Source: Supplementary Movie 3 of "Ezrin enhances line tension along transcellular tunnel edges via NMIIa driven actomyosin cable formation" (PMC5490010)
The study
The authors treat human umbilical vein endothelial cells (HUVECs) for 24 h with the bacterial toxin exoC3 (100 µg/ml), which inhibits RhoA and makes transient tunnels open right through single cells (transendothelial cell macroapertures, TEMs). They study what controls tunnel size, using laser cutting, microscopy and a physical model.

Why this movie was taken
To probe mechanical forces around tunnels that were stable when cut. Cells express LifeAct-GFP, which labels F-actin (shown in grey); the TEM is the dark hole. Three rows, each a different laser target: top, outside the TEM (control); middle, at the TEM edge; bottom, the entire TEM. The left column is the live recording; the right column is an overlay of four time points, whose outline colours are not explained in the caption. One frame every 2 s, 30 frames; ablation falls between frames 5 and 6. A clock is printed in the last frame (00:50). No scale bar is visible in the frames.

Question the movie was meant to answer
Does laser ablation change the size, shape or F-actin signal of a TEM, and does this depend on where the laser is aimed?

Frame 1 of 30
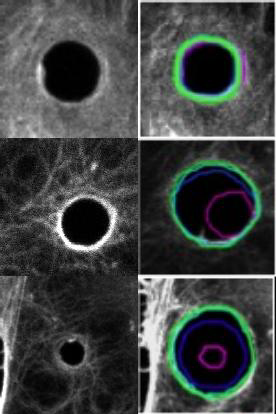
Each row shows part of a spread endothelial cell pierced by a tunnel running through its body from apical to basal surface, so the dark opening is a gap in the cell itself, not a junction between cells. Known from other work, C3 exoenzymes inactivate RhoA, weakening ROCK–myosin contractility and dismantling stress fibres. The cell spreads and thins until its two surfaces meet and fuse. Membrane tension then widens the tunnel, resisted by line tension at the rim, where actin assembles; membrane protrusion later closes it.

Before ablation, all three tunnels are open and nearly round, as expected if tension pulls about equally on all sides. One frame cannot prove they are stable, but the cells were chosen for that. LifeAct marks a strong, almost continuous F-actin ring in the edge-target cell, a fainter, patchy rim thickened on one side in the control, and a thin rim around the small tunnel in the whole-TEM cell. Fine filament meshwork surrounds the lower two tunnels, while thick bundles persist beside the bottom one, possibly in a neighbouring cell.

Cutting asks whether this rim holds the tunnel at its size: if so, damaging it should let the tunnel widen, while cutting elsewhere should not. The overlays summarise later time points, so they do not describe this moment.

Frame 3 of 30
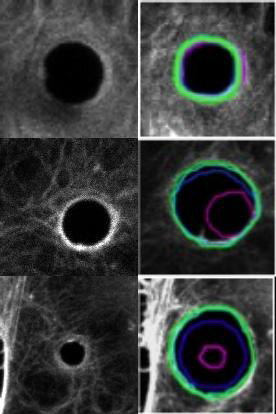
The edge-target and whole-TEM tunnels keep their diameters within about 1% over these 4 s, so the pull of the surrounding membrane and the resistance of the rim look balanced on this timescale. The control tunnel creeps 2–3% wider, so its balance is less exact. This mostly supports the claim that the tunnels were stable before cutting, and gives a baseline for any widening. The small tunnel's thin rim is steady. The edge-target cell keeps its F-actin ring unbroken, but LifeAct fades by about a quarter across that cell, probably through photobleaching rather than actin loss.

The control cell differs. Between the second and third frames LifeAct falls by about half in the cytoplasm just beside the tunnel, by progressively less farther away, and by only about a tenth on the far side. The thickened rim segment nearest the dark patch loses more than half its signal. A focus shift alone should not produce such a graded, local loss, and the image does not blur. The laser therefore probably struck here, earlier than the stated ablation time, and bleached the reporter or damaged the local actin. If so, this is the control cut, and the tunnel neither recoils nor changes shape noticeably.

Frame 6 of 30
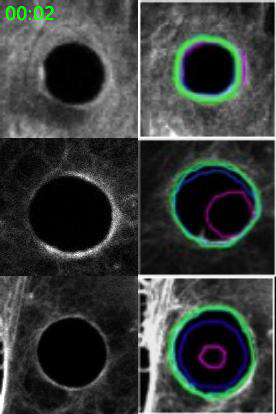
Cutting the rim releases the tunnel from its restraint, and tension in the surrounding cell pulls it open within 2 s. That is probably too fast for actin remodelling alone and fits mechanical recoil.

In the edge-target cell the tunnel's diameter grows about 1.7-fold, mostly to one side. The retreating edge has little LifeAct signal, while bright F-actin arcs survive on the opposite side, which barely moved. The laser therefore probably severed the ring there, and intact actin still holds the rest. That stretch of ring had already dimmed more than the rest just before the cut.

The whole-TEM cell opens evenly, to about 2.8 times its diameter, leaving a thin, faint rim: damage all round frees every side at once. Some of this gain could be cytoplasm destroyed by the laser, but the smooth, round outline suggests tension.

The control tunnel gains only about 1% over these 6 s and shows no event at the stated ablation time, so restraint probably lies at the rim. Most of its cytoplasm and its thickened rim segment regain LifeAct, but the patch beside the tunnel stays dark. A local loss that persists while the rest recovers fits a laser hit better than a focus shift.

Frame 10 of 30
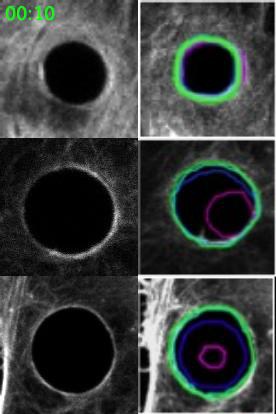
Both cut tunnels keep widening but slow sharply, as if the pull of the cell and the resistance of the rim are approaching a new balance. In these 8 s the whole-TEM tunnel gains roughly 20% in diameter and the edge-target tunnel about 10%, most of it in the first 4 s. This looks like viscous relaxation after the initial recoil. Membrane tension probably falls as the hole enlarges, while line tension at the rim may be recovering.

LifeAct now marks a sharper, continuous rim around the whole-TEM tunnel. Its rim becomes about a tenth brighter even as its perimeter stretches by a fifth, so the edge as a whole has gained F-actin. A thin, faint line also appears along the retreating side of the edge-target tunnel, where signal was weakest. New actin assembly could produce both, but so could the moving edge gathering up the existing meshwork. The edge-target cell's surviving arc becomes thinner and dimmer, perhaps through stretching, partial disassembly or bleaching, and its lower part still hardly moves.

The control tunnel creeps about 2% wider, no faster than before, so damage away from the rim still produces no delayed recoil. Its dark patch persists.

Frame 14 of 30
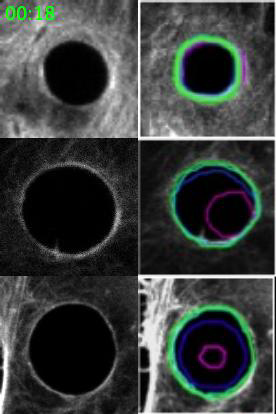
Both cut tunnels now creep rather than spring open, but only the edge-target cell looks close to balance. Over these 8 s its tunnel gains about 3% in diameter, hardly more than the control's 2%, while the whole-TEM tunnel still gains about 6%. All of this is far slower than in the previous 8 s for the cut tunnels.

The edge-target rim is becoming more even from both directions: the surviving arc loses 15–20% of its LifeAct signal, while the stretch that retreated after the cut gains about a quarter, against a steady cytoplasm. F-actin is therefore accumulating where the ring was broken, by assembly or by gathering of meshwork, and could be restoring some line tension. From a bright spot near the arc's lower end, an F-actin spike grows into the opening while the rim beneath it stays still. It lengthens over about 6 s and then holds. It may be a filopodium-like protrusion or a loose end of the severed bundle; either way, it isn't closing the tunnel.

LifeAct still marks a thin, continuous rim around the whole-TEM tunnel, with no clear thickening.

The control cell brightens as a whole by almost a tenth, so the modest gain along one stretch of its rim is not clear evidence of local actin remodelling.

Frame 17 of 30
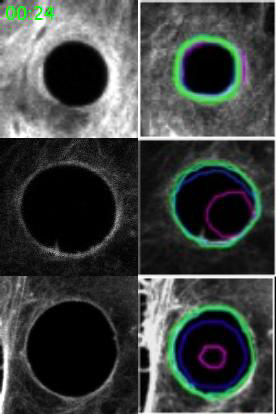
The whole-TEM tunnel is still giving way, so the cell's pull has not yet been matched by its rim: it gains roughly another 5% in diameter in 6 s, without slowing from the previous 8 s. It widens on nearly all sides. Its LifeAct rim stays thin but keeps its brightness as the perimeter grows, so the edge is not simply being diluted by stretch. A slight corner forms where filaments meet the rim on the side facing the thick bundles, so they may be tethering it locally. A faint actin knob also appears on the opposite side.

The edge-target tunnel gains only about 1%, no more than the control, so its response to the cut is nearly spent. Its surviving arc dims further and the spike stops lengthening. Falling membrane tension could explain the near-arrest, but bleaching could mask actin assembly. Later work from this group attributes the limit on laser-driven widening to assembly of an actin cable, and the limit on spontaneous tunnels mainly to relaxing membrane tension (PMC10959525). A thin LifeAct line neither confirms nor excludes such a cable.

The control cell's LifeAct signal rises suddenly by about a quarter across most of the cell in the last 2 s, more like an imaging or focus change than polymerisation.

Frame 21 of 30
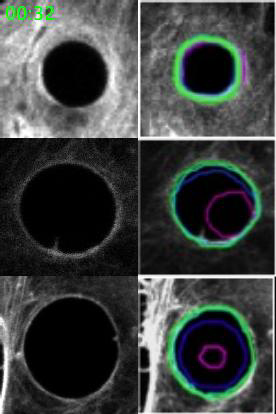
The whole-TEM cell is still yielding: its tunnel gains roughly another 5% in diameter in 8 s, only slightly slower than before. The edge-target tunnel gains 1–2%, about the same as the control, so its late creep can no longer be credited to the cut. The more extensively damaged rim apparently takes longer to balance the cell's pull. Actin around the larger tunnel stays a thin LifeAct line of nearly constant brightness, with no thick cable.

At the corner facing the thick bundles, a compact F-actin spot brightens and moves outward with the edge. The filaments there may still pull on the rim, but they do not anchor it in place. Across the opening, the small actin-rich knob becomes clearer for a different reason: its tip stays where it was while the rim on both sides of it retreats. This looks like a point of the edge left behind, probably still attached to the substrate, rather than a protrusion growing into the opening.

The edge-target cell's rim continues to dim, though bleaching may account for much of this. Its spike lengthens slightly again.

The control cell's bright rim region fades a little after the earlier jump, in step with the rest of the cell, so this is not local actin loss.

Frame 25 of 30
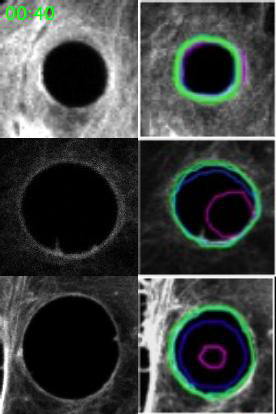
The whole-TEM cell is now coming closer to balance: its tunnel gains only about 2% in diameter over these 8 s, against roughly 5% in the previous 8 s. LifeAct still marks a thin rim with no thick cable, so falling membrane tension and a modest rebuilt rim both remain possible causes of this slowdown. The F-actin spot facing the thick bundles stays on the edge. The knob opposite still holds its place as the rim slips past it, as expected of an anchored point.

The edge-target tunnel grows by only about 1% and shifts slightly together with the nearby cytoplasm. Its actin spike remains, and a second small F-actin bump becomes clearer farther along the same, less displaced side. These may be early protrusions from the rim, but neither closes the opening.

The control tunnel keeps its size while LifeAct signal rises in the cytoplasm beside its rim. The dark zone left next to the tunnel shrinks as its outer part regains signal, while its core stays dim. This could be exchange of bleached for fresh reporter, rebuilding of actin after laser damage, or part of the general brightening. Either way, it doesn't alter the tunnel's force balance detectably.

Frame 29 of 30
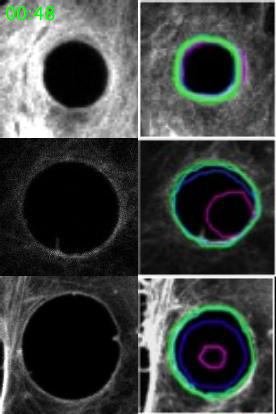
The whole-TEM tunnel has not quite stopped: it gains about another 2% in diameter over these 8 s, as in the previous 8 s, so the cell's pull still slightly exceeds the rim's resistance. The edge-target tunnel gains less than 1%, little different from the control, and looks balanced at its larger size. Neither has begun to close.

Around the whole-TEM tunnel the rim still lacks a thick cable, but F-actin marks separate points. The knob brightens and projects further, mostly because the rim keeps retreating around it; its tip edges into the opening only in the last few seconds. A new spot on another stretch of the edge likewise begins to lag behind its neighbours, and a tiny bump shows on the side toward the thick bundles. Points still attached to the substrate, left behind by a moving edge, would look like this, though local protrusion may now be adding to the knob. In the edge-target cell the spike persists but dims, and the second bump fades.

The control tunnel keeps its size although LifeAct signal rises in the cytoplasm on one side. The outer part of its dark zone has refilled, but the core is still only about half as bright as the cytoplasm nearby, and the tunnel stays in balance.

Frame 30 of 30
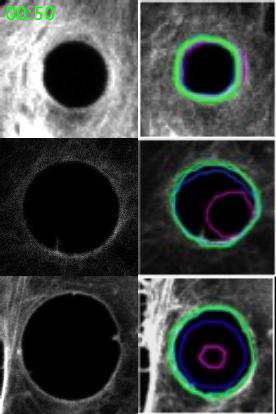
The control tunnel keeps its size in these last 2 s and the edge-target tunnel nearly so, while the whole-TEM tunnel is still edging wider, by a little under 1%. By the printed clock neither enlarged tunnel has started to close within 50 s.

Across the movie, the edge-target tunnel has doubled in diameter and the whole-TEM tunnel has grown about fourfold, most of it in one recoil, while the control has crept about 12% wider without recoil. This supports the rim as the structure that restrains the cell's pull. The outlines agree: the edge-target tunnel spread away from a side that hardly moved, the whole-TEM tunnel grew on all sides, and the control outlines nearly coincide.

LifeAct shows no thick cable around either cut tunnel. Falling membrane tension, a modest rebuilt rim, or both could slow the widening; the signal alone cannot separate them. The whole-TEM cell's knob looks mainly like an attached point left behind by the retreating rim, whereas the edge-target cell's spike grew from a still rim, so it is the better candidate for a protrusion. With one cell per treatment, this comparison is illustrative.

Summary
A transendothelial tunnel stays open because two forces nearly balance: tension in the thin, spread cell pulls the edge outward, while an actin-bearing rim resists. Before cutting, the two tunnels to be cut at the rim hold their size and the control creeps slightly. Within 2 s of cutting (clock 00:02), the edge-target tunnel reaches about 1.7 times its diameter, mostly by retreat of one side, and the whole-TEM tunnel about 2.8 times, evenly. Such speed fits elastic recoil. Both then widen ever more slowly. The edge-target tunnel grows no faster than the control after about 00:18 and ends at about twice its starting diameter. The whole-TEM tunnel reaches about four times and is still gaining about 2% per 8 s at 00:50.

Neither tunnel builds a thick LifeAct cable or begins closing by 00:50, but rims do gain actin early: the whole-TEM rim brightens while it stretches, and the severed side of the edge-target rim regains signal by about 00:18. Later work from this group holds that actin cable assembly controls widening after ablation, and membrane relaxation the size of spontaneous tunnels (PMC10959525); this movie cannot separate the two. The control tunnel creeps about 12% wider over the movie but never recoils. Its cytoplasm darkens locally at the third frame and the patch persists, so its laser hit probably came 4–6 s before the cuts in the other rows.

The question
Size: clearly yes, and the target matters. Frames 1 and 6 show abrupt widening only in the two cells cut at the tunnel, greatest when the whole tunnel was hit; frames 17–30 show slow relaxation in the whole-TEM cell, and creep near the control's rate in the edge-target cell.

Shape: partly. The edge cut displaces the tunnel to one side, yet all three tunnels stay nearly round.

F-actin: partly. The edge-target cell's continuous ring is interrupted at frame 6, its remaining arc dims and its cut side partly recovers, while the whole-TEM cell keeps a thin rim of nearly constant brightness. Bleaching and brightness jumps prevent reliable measurement, including of the control's rising signal.

Overall the movie answers partly: one cell per target, different starting sizes, uncertain control timing and possible direct laser destruction limit the comparison.

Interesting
First, the two cut tunnels end at similar apparent diameters despite very different starting sizes. Cell tension might set a common final size once the rim fails. Confidence is low, since magnification may differ between rows and the larger one is still growing. Cutting many tunnels of known size, with cell area and membrane tension measured, would test it.

Second, the edge-target cell's surviving F-actin arc hardly moves while the cut side retreats, yet the tunnel becomes round again. Local actin or adhesions may anchor one side while line tension smooths the outline. The asymmetry is clear, its cause moderately uncertain. Cutting different rim sectors while imaging adhesions would help.

Third, two kinds of F-actin projection appear on the enlarged rims. The edge-target cell's spike grows over several seconds from a still rim, as a protrusion or freed bundle would. The whole-TEM cell's knob keeps its tip nearly fixed while the rim retreats around it, as an adhesion or retraction fibre would. In the paper's movie of a myosin-depleted cell (Supplementary Movie 7), fine LifeAct fibres similarly remain inside a widening tunnel. The movements are clear, the identities uncertain. Imaging adhesion and membrane markers, with Arp2/3 or formin inhibition, could separate these.

